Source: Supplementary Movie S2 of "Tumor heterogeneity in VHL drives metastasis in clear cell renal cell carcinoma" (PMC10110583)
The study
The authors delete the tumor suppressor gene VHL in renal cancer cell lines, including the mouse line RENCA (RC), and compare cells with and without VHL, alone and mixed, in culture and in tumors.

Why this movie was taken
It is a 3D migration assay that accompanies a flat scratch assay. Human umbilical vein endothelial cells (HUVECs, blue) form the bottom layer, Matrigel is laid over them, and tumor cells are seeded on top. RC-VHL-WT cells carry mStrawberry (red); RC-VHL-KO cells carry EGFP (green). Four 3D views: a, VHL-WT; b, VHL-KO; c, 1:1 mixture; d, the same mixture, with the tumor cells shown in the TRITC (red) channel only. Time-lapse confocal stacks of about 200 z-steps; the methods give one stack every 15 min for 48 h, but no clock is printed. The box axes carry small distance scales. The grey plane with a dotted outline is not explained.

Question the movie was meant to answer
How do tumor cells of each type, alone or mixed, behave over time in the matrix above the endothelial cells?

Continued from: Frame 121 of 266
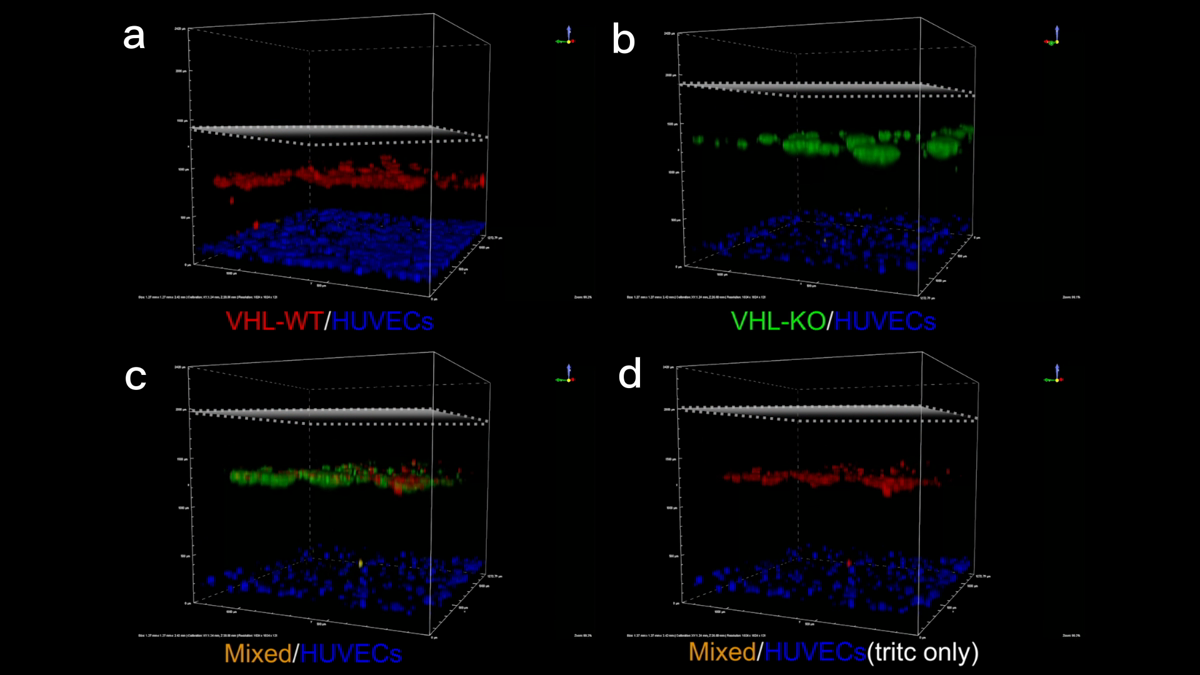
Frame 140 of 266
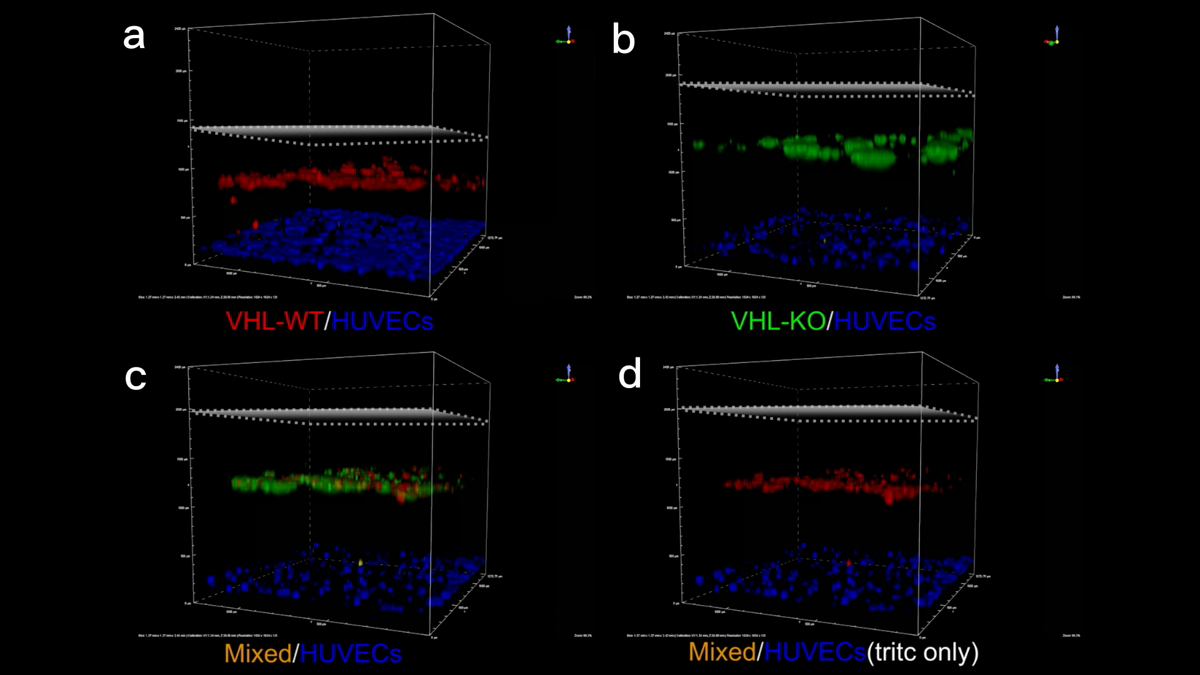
VHL-WT cells alone have nearly stopped sinking, while the other two layers carry on. Over a similar interval, by the axis ticks, WT drops only about 10-15 µm, KO cells about 45 µm and mixed cells roughly 65 µm. The mixture keeps the pace of the last interval, KO cells ease slightly and WT cells fall to about a third of theirs. A WT gel that has finished settling would fit, as would WT cells that no longer pull or digest. The steady mixed descent suits persistent matrix creep, or sustained traction and digestion.

VHL-KO patches keep their smooth, compact shapes, while the edge of the WT band looks more beaded. In the mixture, cells of both types bridge the middle lobe and the deepest one, so those two are not fully separate. WT and KO cells still descend together, with small cells left above and without a free leader below.

HUVECs beneath WT cells are packed much more densely than in the other gels, and this sheet now becomes patchier, opening dark gaps near its centre and thinning at one corner. Endothelial retraction or rearrangement on Matrigel could explain this, as could cell loss or fading label. If the density difference reflects cell number rather than display settings, endothelial signals may differ too, confounding comparison of VHL status. No HUVECs visibly rise toward the tumor cells.

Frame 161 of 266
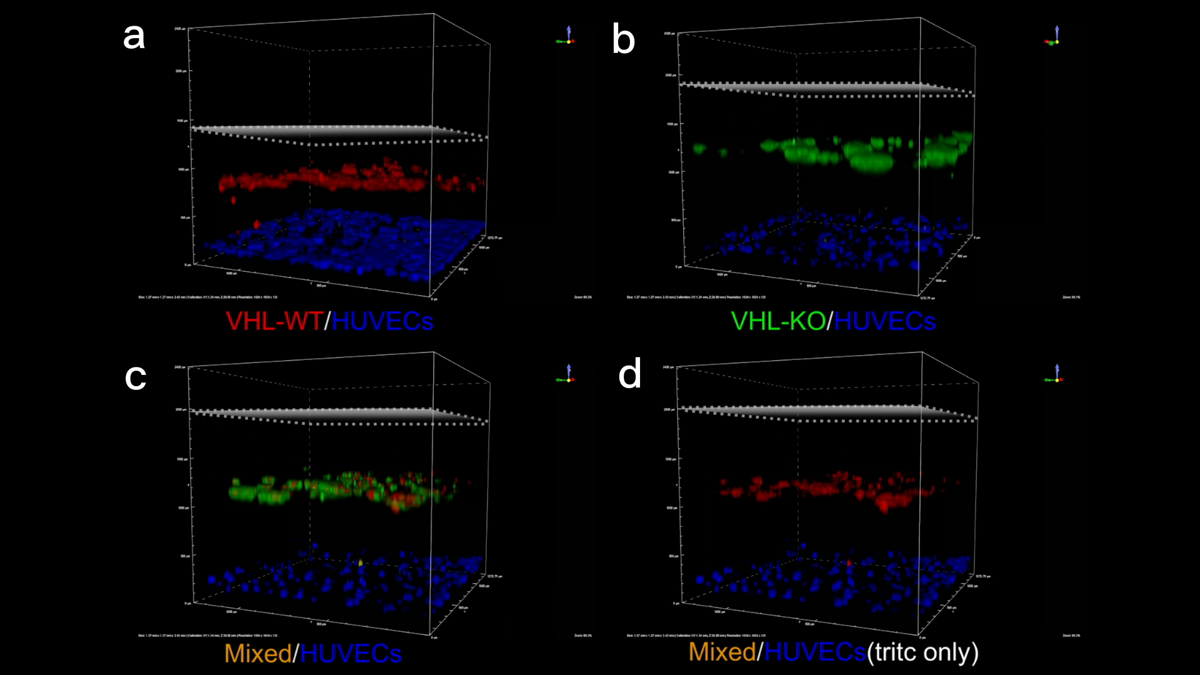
The mixed layer is coming apart in depth: its heavy lobes sink by roughly 75-120 µm while small cells and clumps above them drop only about 20-75 µm. A gel sagging uniformly would carry both tiers equally, so clump weight, or stronger traction and digestion by joined cells, probably adds to any matrix creep. The pure VHL-KO gel shows the same arrangement, with thick patches below and small clusters left above, so the two tiers do not require mixing.

The three views no longer run together: the WT image stops changing about a third of the way through the interval and the KO image about two thirds through. The drops of about 5 µm for WT and 40 µm for KO therefore cover fewer recorded stacks than the mixture's. Stack for stack, WT cells remain almost at a standstill, KO cells continue at their earlier slow pace and the mixture keeps going slightly faster than before.

The lowest lobe is rich in mStrawberry WT cells, and its tip is the WT clump that brightened much earlier, so WT cells are not simply held back in the mixture, though KO help is not proven. The bridges between lobes thin. Beneath WT cells, the HUVEC sheet keeps the gaps that opened earlier, with slightly more before its image freezes. No tumor layer or lobe has reached the HUVECs.

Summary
Each view shows about 77 recorded stacks, but at different playback rates: VHL-WT stops changing at frame 147, VHL-KO at 155 and the mixture at 161, and the rest of the movie is frozen. Nothing is hidden after frame 161, and views should be compared stack for stack. The stacks would cover about 19 h at the stated 15 min spacing, or about 38 min each if they span 48 h; no clock decides this.

Tumor cells on Matrigel can descend by integrin traction and protease digestion, or be carried down by settling and gel deformation. All populations started near the reference plane and sank as layers without fast leaders. Measured from the fifth stack, WT, KO and mixed layers had sunk very roughly 210, 240 and 210 µm by stack 21, 350, 420 and 450 µm by stack 41, and 450, 620 and 730 µm at the end. WT cells slowed steadily and almost stopped over their last dozen stacks, while KO and mixed cells were still descending when their recordings ended.

VHL-KO cells gathered into thick, smooth patches from about frame 44, leaving small clusters above. WT cells stayed a looser, beaded band. The mixture formed shared WT/KO lobes by frame 101, which drew ahead of small lagging cells. HUVECs stayed on the floor, and no tumor layer reached them.

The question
Partly answered. VHL-WT cells alone travel least, VHL-KO cells further and mixed cells furthest, and this ranking survives matching by stack. In the TRITC-only view, mStrawberry WT cells descend with KO cells and populate the lowest lobe, well beyond the distance WT cells cover alone. That is compatible with KO cells promoting WT invasion. The flat scratch assay (Movie S1) points the same way without gravity or a sinking gel: WT cells alone advance little, while KO cells, and WT cells mixed with them, move clearly into the gap. In other work, VHL knockout made RENCA cells more invasive through Matrigel (PMC4928183), and VHL-negative cells raised the migration of VHL-positive ones through soluble factors such as periostin (PMC10743428).

Active cooperation is not shown in this movie. Each condition has one gel, the WT gel starts lower, early descent is nearly the same in all, and layers move as sheets; the mixed sheet even slid sideways as one. Cells left above the lobes argue against uniform sagging alone, but not against heavy clumps sinking.

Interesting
First, by the end the layers have lost similar shares of their starting height above the HUVECs, roughly 40% for WT and KO and 45% for the mixture, although the distances differ. Thicker gels settling further and longer could produce much of the ranking without any VHL effect. Measurements are rough; moderate confidence. Test with beads embedded in height-matched gels, with fixed cells or protease and myosin inhibitors.

Second, large KO and mixed clusters outpace small cells above them. Clusters could pool traction and proteases, or simply be heavier. I am confident of the separation, not its cause. The compact KO patches are unexpected, because RENCA cells without VHL lose E-cadherin and gain N-cadherin (PMC4928183). Test by inverting the assay, tracking cluster size against speed, and blocking N-cadherin or MMPs. VHL re-expression or HIF-1α deletion would test the VHL link; in this line HIF-1α, not HIF-2α, drives the mesenchymal change (PMC4928183).

Third, HUVEC coverage changes with time: the dense sheet beneath WT cells opens gaps from about frame 121 to 147, and the sparser HUVECs beneath KO cells lose about a quarter of their visible coverage, with a further fall around frames 72-101, without dimming. This could be retraction, network formation, death or label loss; low confidence that tumor signals cause it. Test with HUVEC-only gels of equal density, a death dye and VE-cadherin staining.

